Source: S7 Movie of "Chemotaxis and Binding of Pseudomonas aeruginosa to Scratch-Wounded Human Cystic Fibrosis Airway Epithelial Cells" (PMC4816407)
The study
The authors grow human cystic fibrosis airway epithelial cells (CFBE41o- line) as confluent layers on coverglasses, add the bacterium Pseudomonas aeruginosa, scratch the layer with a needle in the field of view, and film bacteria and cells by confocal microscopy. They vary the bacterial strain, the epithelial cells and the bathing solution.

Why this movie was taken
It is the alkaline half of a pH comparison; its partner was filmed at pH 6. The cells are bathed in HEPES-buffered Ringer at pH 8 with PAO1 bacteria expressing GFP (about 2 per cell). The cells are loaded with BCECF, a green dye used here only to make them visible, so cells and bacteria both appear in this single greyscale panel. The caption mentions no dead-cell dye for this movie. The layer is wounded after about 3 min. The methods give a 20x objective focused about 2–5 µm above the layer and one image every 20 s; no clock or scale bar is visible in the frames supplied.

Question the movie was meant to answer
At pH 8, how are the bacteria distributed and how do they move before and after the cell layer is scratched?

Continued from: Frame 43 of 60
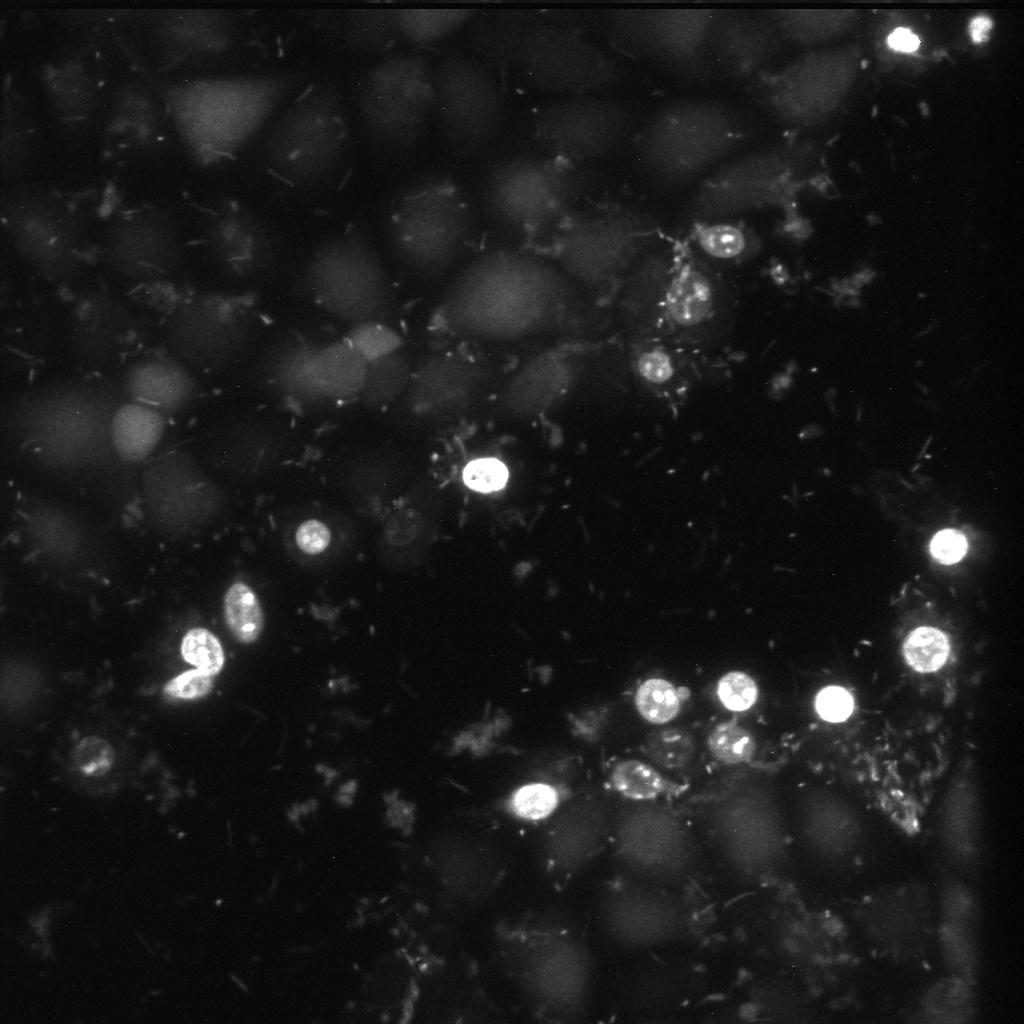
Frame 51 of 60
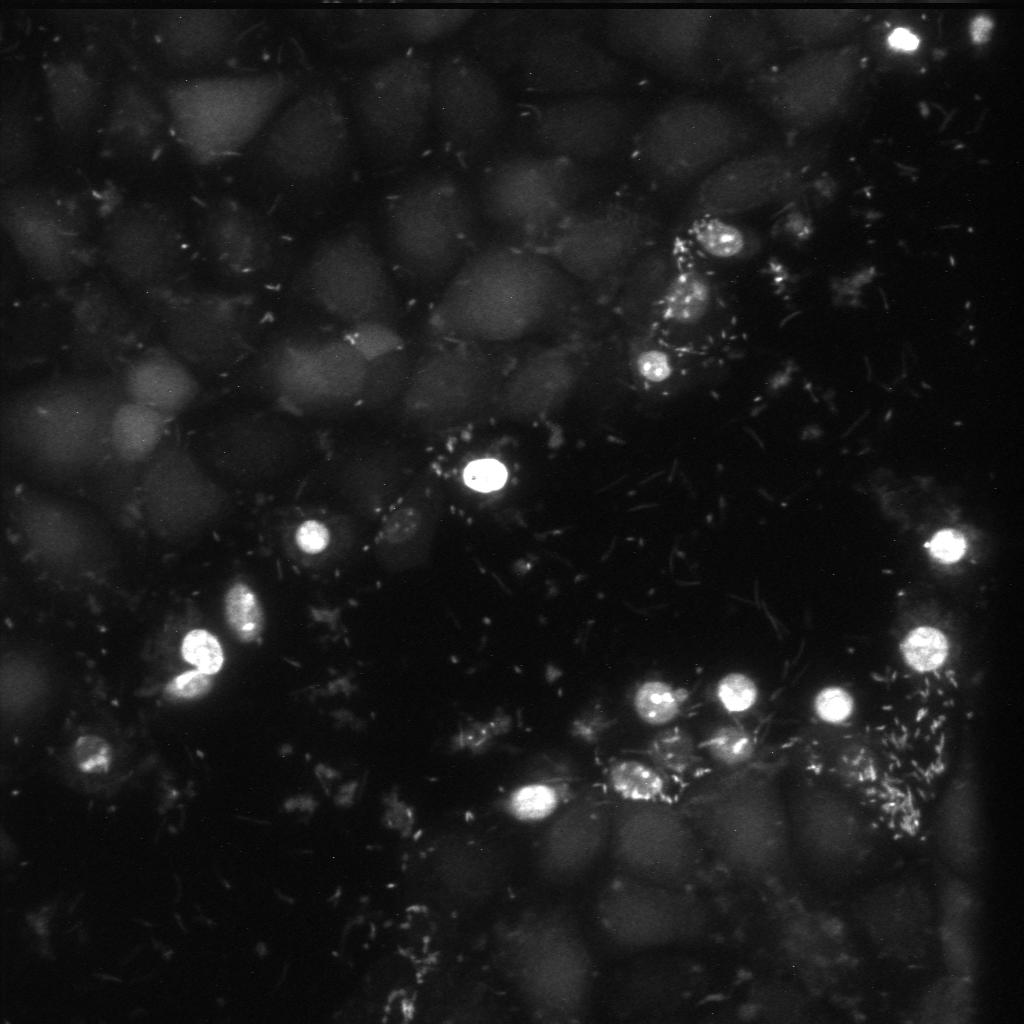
Thirteen minutes after the scratch, many PAO1 are still lodged on damaged epithelium, while others swim across the wound. For about two minutes little changes. Then, within a single 20 s interval, bacteria appear as dense, distinct rods on the lower-right remnants, beside upper-margin nuclei and along the rim of the pale lower-margin cell. Intact cell borders sharpen and most intact cells brighten at the same moment, while several nuclei and small rounded cells dim, so the focal plane probably dropped toward the glass and this is not evidence of a second chemotactic wave.

Many bacteria had therefore probably lain just below the plane, attached to remnants or drawn by residual leakage. Their number on the lower-right remnants hardly changes across the shift; what changes is how sharply they show. Swimmers over the open gap don't jump either, so their earlier decline there was mostly real. Long, some curved streaks in the bare wound show that motility persists at pH 8; curved paths are typical of *P. aeruginosa* swimming near cells and glass (PMC5155295).

Before the focus shift, a faint nucleus was already emerging among the lower-right remnants, which suggests continued slow fluorophore entry. Most intact neighbours keep BCECF and attract few bacteria, and the gap stays open.

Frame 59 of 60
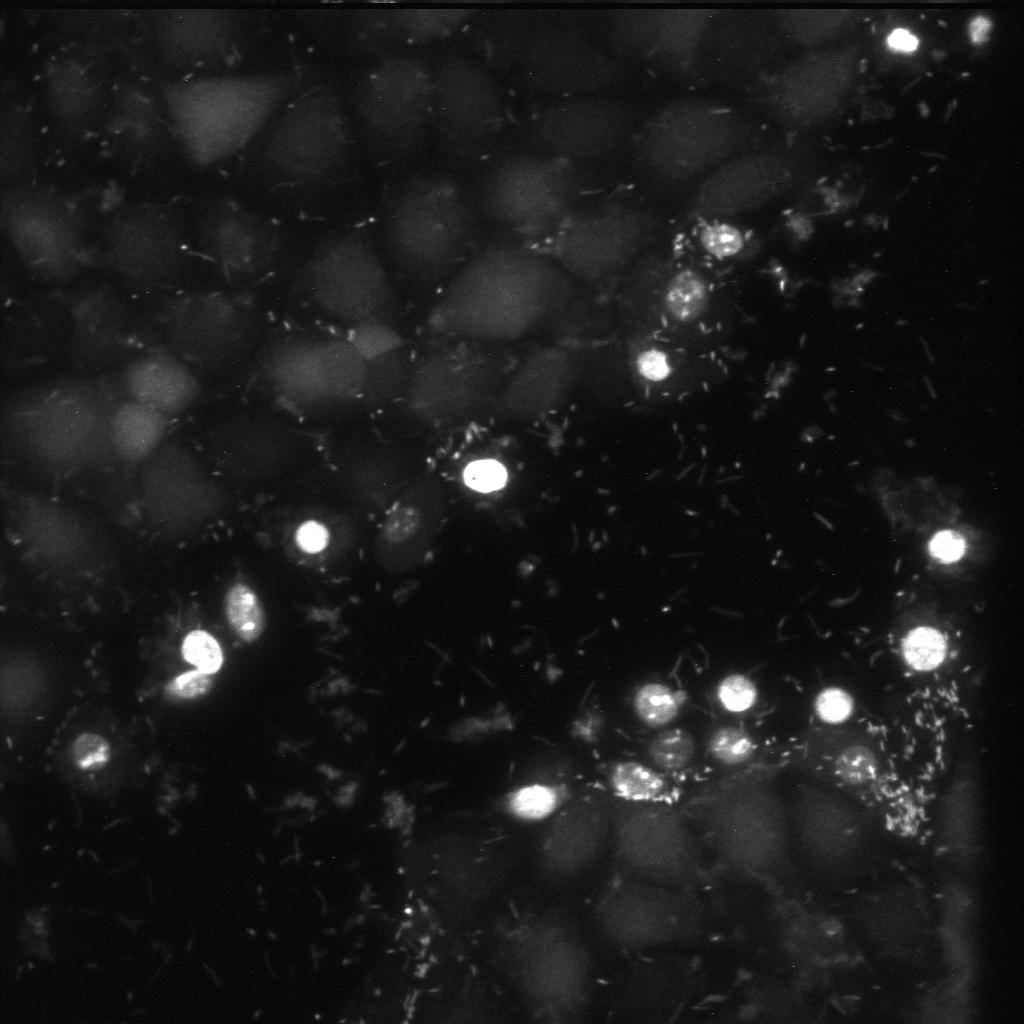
About 16 minutes after the scratch, PAO1 persist as two populations: bacteria lodged on damaged epithelium and swimmers crossing the bare wound. The dense lower-right patch keeps much of its outline over 160 s while rods inside it shift, so it probably mixes attached bacteria with mobile ones held by weak leakage or by the edges of the remnant. Bacteria around the upper-margin nuclei change places but don't clearly thin. Streaks in the wound keep changing place and direction, so motility lasts at pH 8. Swimmers over the gap become more numerous again in the last minute; a small focus step comes at the same time, so this can't be read as a new response, and no new swarm forms.

Damaged cells are still slowly staining: nuclei become clearer beside the lower-right patch, among the lower-margin remnants and at the upper margin. An upper-margin nucleus brightens steadily before the focus step, so not all of this is focus. Gradual fluorophore entry fits.

Most intact neighbours keep BCECF; bacteria pass over them without massing, and the wound stays open. The strong response was thus early and transient, leaving a local residue; whether pH 6 changes it needs the partner movie.

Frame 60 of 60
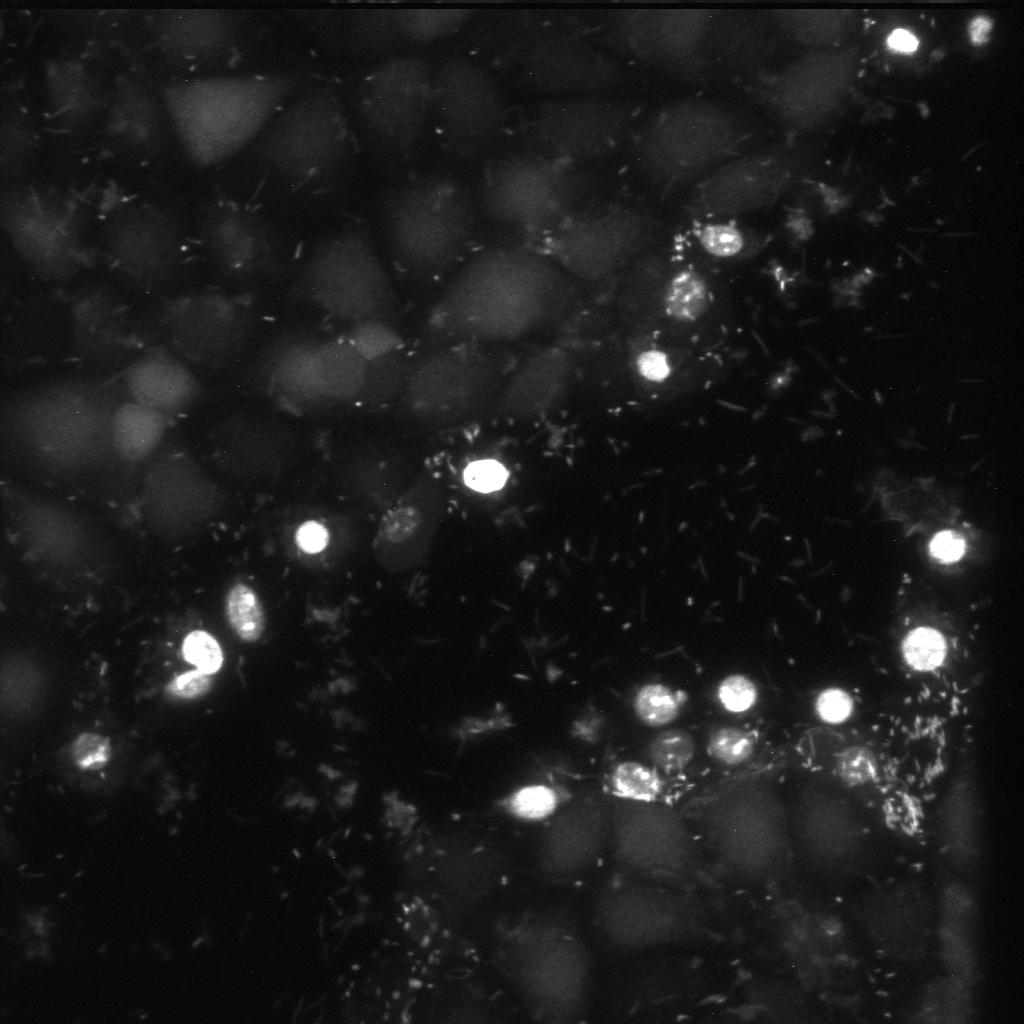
PAO1 keeps trafficking through the wound and its cell remnants in the last 20 s, with no new swarming. Streaks over the bare area again lie at new sites and in mixed directions, so swimming persists at pH 8.

The lower-right patch stays in place, but its rods rearrange: at its lower end they now form a tight oval whorl with curved streaks. This suggests bacteria moving along or within a ruptured cell's remains, perhaps trapped by its edges or held by weak leakage, so the patch looks like a mobile population with some attached members. A thin curved outline lies beside a neighbouring lower-margin nucleus, along the same rim where bacteria lined up a minute earlier. That repeat favours bacteria tracing the edge of a ruptured cell over one swimmer's chance track, though it doesn't prove it.

Damaged nuclei barely change, as expected if fluorophore entry takes minutes. Most intact neighbours still hold BCECF without attracting a crowd, and the wound remains open.

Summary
An intact CFBE41o- layer gives PAO1 no strong, lasting target; broken cells do, probably by leaking attractants that the bacteria follow by chemotaxis. For the first 3 min at pH 8, scattered bacteria swim over the epithelium in mixed directions, forming only brief groups and a few fixed spots. Between 180 and 200 s the needle opens a broad wound and several marginal cells lose BCECF. Within about a minute PAO1 mass on damaged cells at both margins, far too fast for growth; the swarm peaks by about 5 min and then breaks into local clusters. One of these, beside a ghost cell at the lower margin, grows until about 10–11 min and keeps its numbers to the end. From about 6 to 14 min swimmers and the other clusters thin as ruptured cells' nuclei become fluorescent, which suggests a fading leak, though slow focus drift adds to it. A probable focus step near 16 min makes bacteria on remnants sharp again. At 19 min 40 s swimming continues and the wound is open. Intact cells draw no crowd. Most of their dimming is one step within about 40 s of the wound, shared by all the intact cells measured, with only modest change later, so it is probably an imaging change rather than dye loss or steady bleaching.

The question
At pH 8, PAO1 are sparse, dispersed and mostly motile before the scratch (frames 1–10). Afterwards they collect quickly on damaged cells at the wound margins, while others swim through the gap (frames 11–19). The swarm then loosens into local clusters (frame 27), leaving lodged or confined bacteria and free swimmers to the end (frames 51–60).

The movie answers clearly where bacteria gather and that motility persists. It answers movement only partly: 20 s intervals prevent tracking and speed measurement, one focal plane misses bacteria, and chemotaxis is inferred. The same paper's movie of a mutant lacking PctA, PctB and PctC, chemoreceptors that sense amino acids and related compounds (PMC6974571), shows no such gathering, which supports chemotaxis. In the pH 6 partner bacteria also gather at the wound, but from a sparser start and with a later peak, about 4 min after wounding against about 2 min here. One movie of each, with different wounds and bacterial densities, cannot make that a pH effect.

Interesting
1. Nuclei of ruptured cells brighten over minutes, with nucleolus-like spots, though the caption names no dead-cell dye. Permeable membranes probably admit a fluorophore that binds inside. Two other BCECF movies of the paper show ghost cells without obvious nuclear brightening, so BCECF alone may not explain it; in another movie added propidium iodide labels cells at the wound, which its caption describes as uptake into nuclei. I am confident these are nuclei, but not of the fluorophore. Emission spectra, and scratching without BCECF or without bacteria, would test its source.

2. Damaged cells attract bacteria unequally and at different times: a nearly bare ghost gathered bacteria only later, as the main swarm was already breaking up. Leak rate or remaining contents may set attraction. Confidence is moderate; the wedge grew while focus was fairly stable. Puncturing single cells while imaging dye loss, bacterial counts and z-stacks, with chemotaxis mutants as controls, would test this.

3. Late bacteria on the lower-right remnants rearrange into an oval whorl between frames 59 and 60, and others line the rim of a neighbouring ghost in frames 57 and 60. They may be circulating inside or along cell remnants, held by edges rather than by pili. Confidence is low, from few images. Fast three-dimensional imaging with a membrane marker, comparing pilus and flagellar mutants, could distinguish these.

